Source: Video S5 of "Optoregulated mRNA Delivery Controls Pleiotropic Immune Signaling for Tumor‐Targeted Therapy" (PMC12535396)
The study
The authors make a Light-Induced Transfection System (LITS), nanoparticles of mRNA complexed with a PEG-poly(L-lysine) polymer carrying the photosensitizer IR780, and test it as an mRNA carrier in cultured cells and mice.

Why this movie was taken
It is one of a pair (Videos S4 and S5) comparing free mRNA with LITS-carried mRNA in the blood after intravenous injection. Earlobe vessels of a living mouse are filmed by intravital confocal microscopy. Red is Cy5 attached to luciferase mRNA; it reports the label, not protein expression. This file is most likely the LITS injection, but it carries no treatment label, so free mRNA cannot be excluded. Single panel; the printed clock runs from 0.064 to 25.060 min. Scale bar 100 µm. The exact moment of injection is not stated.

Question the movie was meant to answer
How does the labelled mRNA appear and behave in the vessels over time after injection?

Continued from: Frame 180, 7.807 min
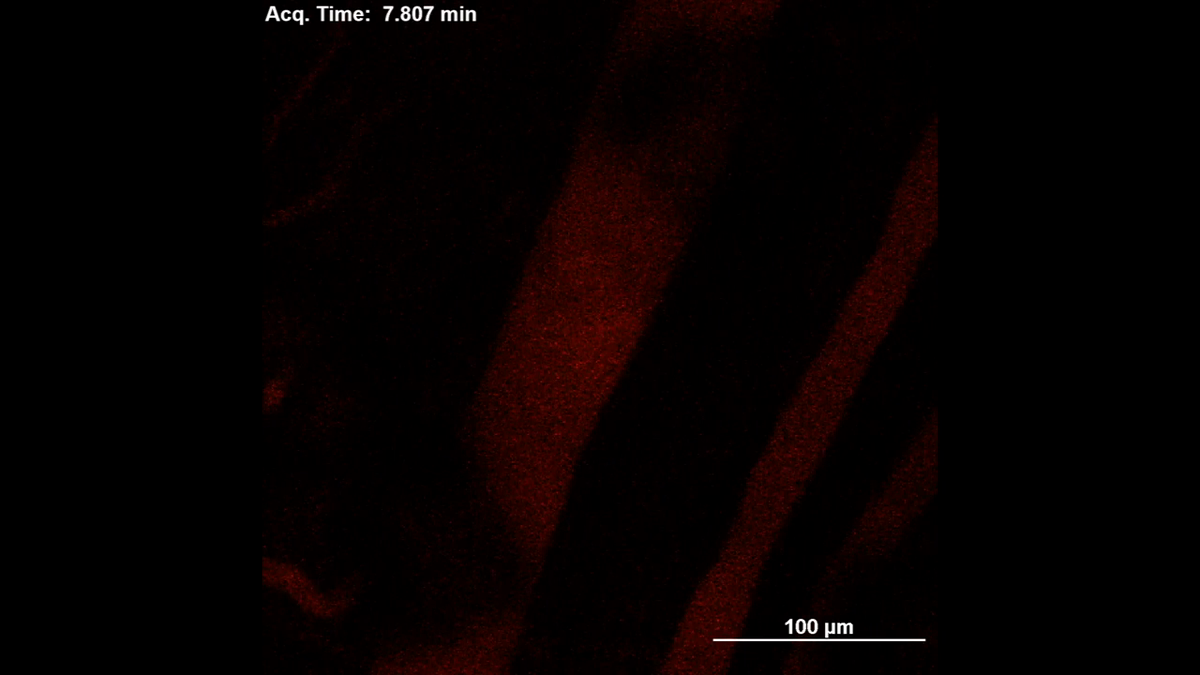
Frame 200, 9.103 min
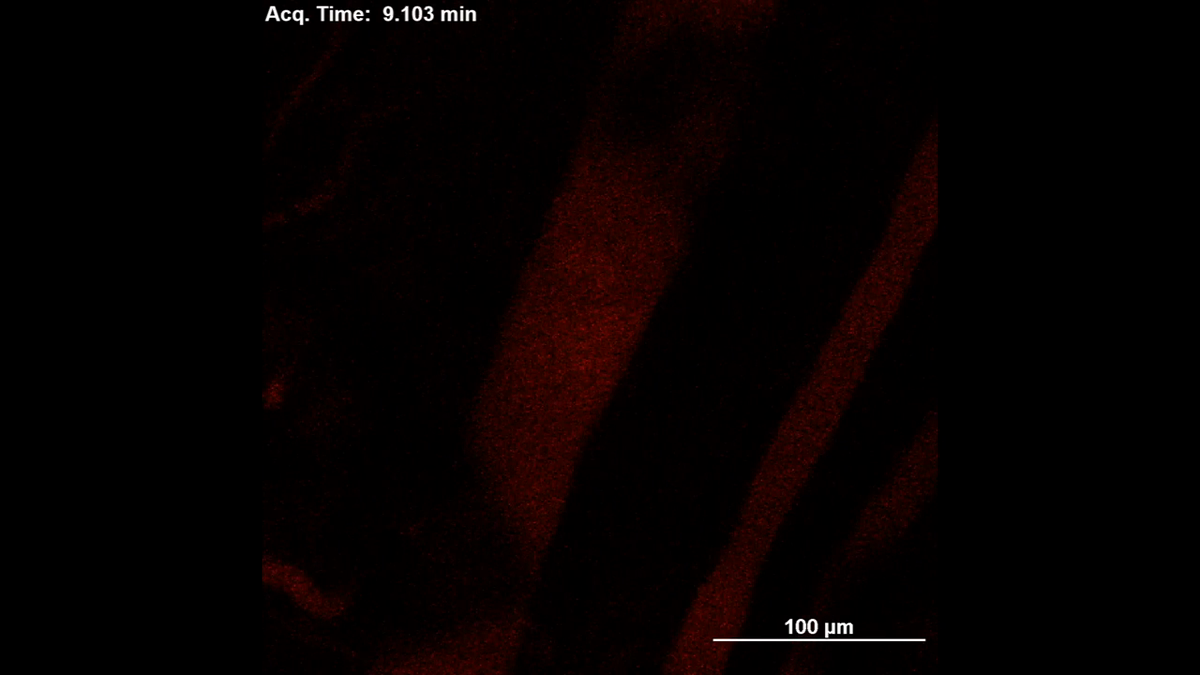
The ear circulation keeps losing Cy5-mRNA very slowly: over 78 s the arteriole and its companion venule dim by about 6–7%, and both stay continuously supplied with label more than 8.5 min after it arrived. The arteriole and venule fade together, which fits a small fall in the shared plasma pool, though the change is close to the noise.

The arteriole narrows along its middle stretch from about 23 to 21 µm by 8.6 min and is still narrow at 9.1 min, while the venule's outline holds. This repeat makes the faint narrowing in the previous interval more credible and suggests that weak changes in smooth-muscle tone continue.

Labelled plasma still reaches the thin capillaries beyond the venule. The endothelium shows no visible leak between the paired vessels, and no wall-bound rim or persistent clumps have built up, so local retention still does not explain the loss.

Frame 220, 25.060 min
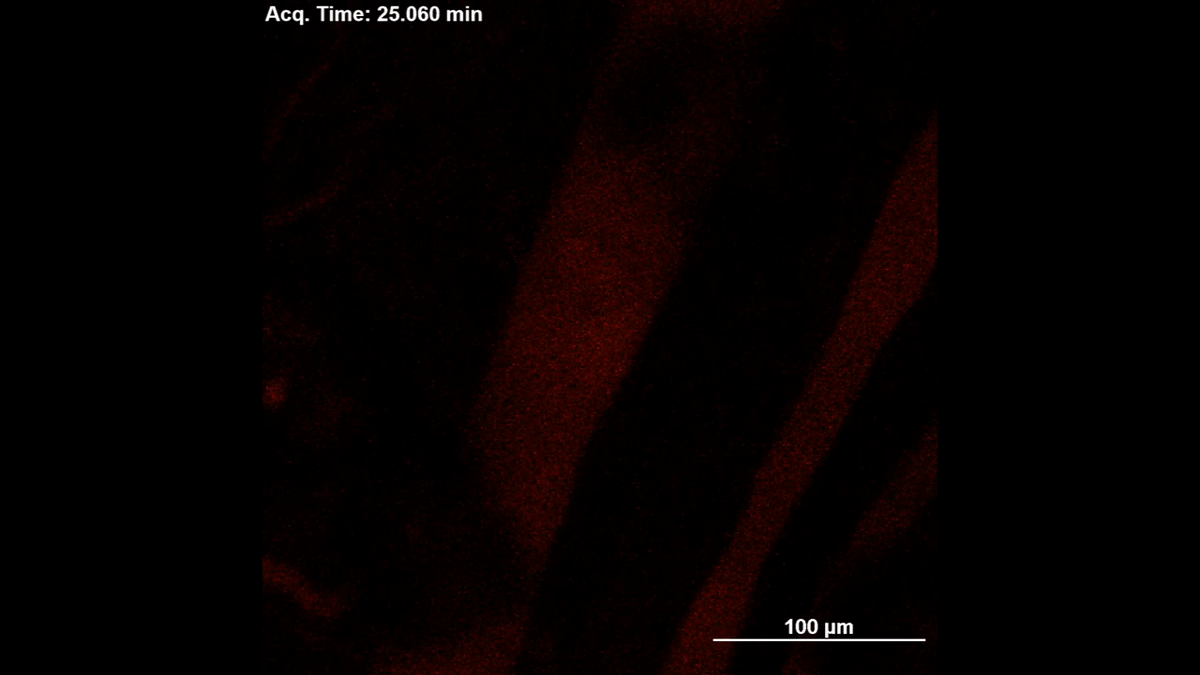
The circulation still holds much of its Cy5 label about 25 min after arrival. The arteriole and venule keep nearly the same brightness up to 10.0 min, while the arteriole widens back slightly to about 22 µm by 9.6 min. The movie then jumps to 25.06 min, by which time the venule has dimmed by about 17% and the arteriole by about 8%, but both are still filled. The plasma pool therefore drains slowly, probably through gradual organ uptake or carrier breakdown. The autofluorescent edge spot has not dimmed, so detector drift is an unlikely cause. In the companion free-mRNA movie the venule loses about 55% over the same gap and is nearly dark. That contrast supports longer circulation in LITS, although labelled fragments or protein-bound dye remain possible and each movie shows one field.

The arteriole has widened by about half, from about 20 to 31 µm, along the last 40 µm nearest the field edge, while its lower stretch and the venule keep about their former widths. Local smooth-muscle relaxation is likely, but a small shift in depth is possible, and the gap hides its timing.

The short vessel segment beyond the venule has dimmed too. The endothelium shows no clear leak between the paired vessels, and no rim or clumps have built up.

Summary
Blood carries the injected Cy5-mRNA, packed in LITS, through the heart and lungs to the ear, where arterioles feed capillaries that drain into venules. Endothelium keeps large solutes in plasma while organs elsewhere remove them. At 0.064 min the ear vessels held no detectable label. By 0.450 min Cy5 filled the probable arteriole, and by 0.833 min its wider companion venule, an order that supports the vessel identities. By 1.361 min the venule outshone the arteriole, and from then on the two dimmed largely in step. Signal fell quickly to about 2.8 min, as mixing gave way to probable early removal, and more slowly to 10 min. After an unfilmed gap, the larger vessels were modestly dimmer but still filled at 25.060 min. The arteriole narrowed from about 28 to 20 µm within about 1.3 min of its widest point at 0.833 min, then mostly stayed between 20 and 24 µm with small reversals, while the venule kept its outline; changing smooth-muscle tone is the likely cause. The endothelium showed no clear leak between the paired vessels, and no lasting clumps or wall-bound rim formed.

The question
Largely answered for the label. Labelled mRNA reaches the vessels between 0.064 and 0.450 min, fills the venous side by 1.361 min, and stays inside the lumens as a mostly even plasma signal. The file's opening title identifies the dose as LITS, and its companion movie shows free Cy5-mRNA. Both fall at a similar pace at first, and both remain visible at 10 min. From just under 2 min to 25 min, the LITS venule keeps about 43% of its signal, against about 11% with free mRNA. The free-mRNA vessels also carry bright moving specks and streaks, probably aggregates or cells that have taken up label, which are nearly absent here. This supports longer, more even circulation in LITS. Each condition is one field, brightness may not be scaled alike or linearly, and the 10–25 min gap prevents a reliable half-life. Cy5 cannot distinguish intact mRNA in particles from fragments or protein-bound dye. Faint leakage below the display's dark level could also be missed.

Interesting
1. The arteriole loses about a quarter of its width soon after label arrives and does not regain it along most of its length, with smaller reversals on top; near the field edge it is widened by about half at 25.060 min. This could be sympathetic tone, anaesthesia, temperature or a response to the injection. Vasomotion is common in ear arterioles of conscious mice and can cycle in about 4 s, too fast for these frames, but is less frequent under anaesthesia (PMC4188025). I am confident of the early narrowing, less so of the later changes. Longer, faster recordings before injection, vehicle controls and smooth-muscle calcium reporters would separate these.

2. A short vessel segment about 11 µm wide beyond the venule fills slowly: label extends along it until about 5 min, and it holds its brightness to about 6.5 min while the main lumens fade, then dims by 25.060 min. It may be a poorly perfused loop, a segment where label is retained on endothelium, or a lymphatic capillary; the movie cannot tell. A second plasma tracer with endothelial and lymphatic markers would test this.

3. A single short streak crosses the arteriole at 3.933 min and is later gone. It could be an aggregate, a blood cell carrying label or a detector spike. Similar bright specks are common with free mRNA, so real particles can look this way, and LITS may suppress their formation. Fast line scans with platelet and leukocyte labels, in repeated animals for both doses, would decide.

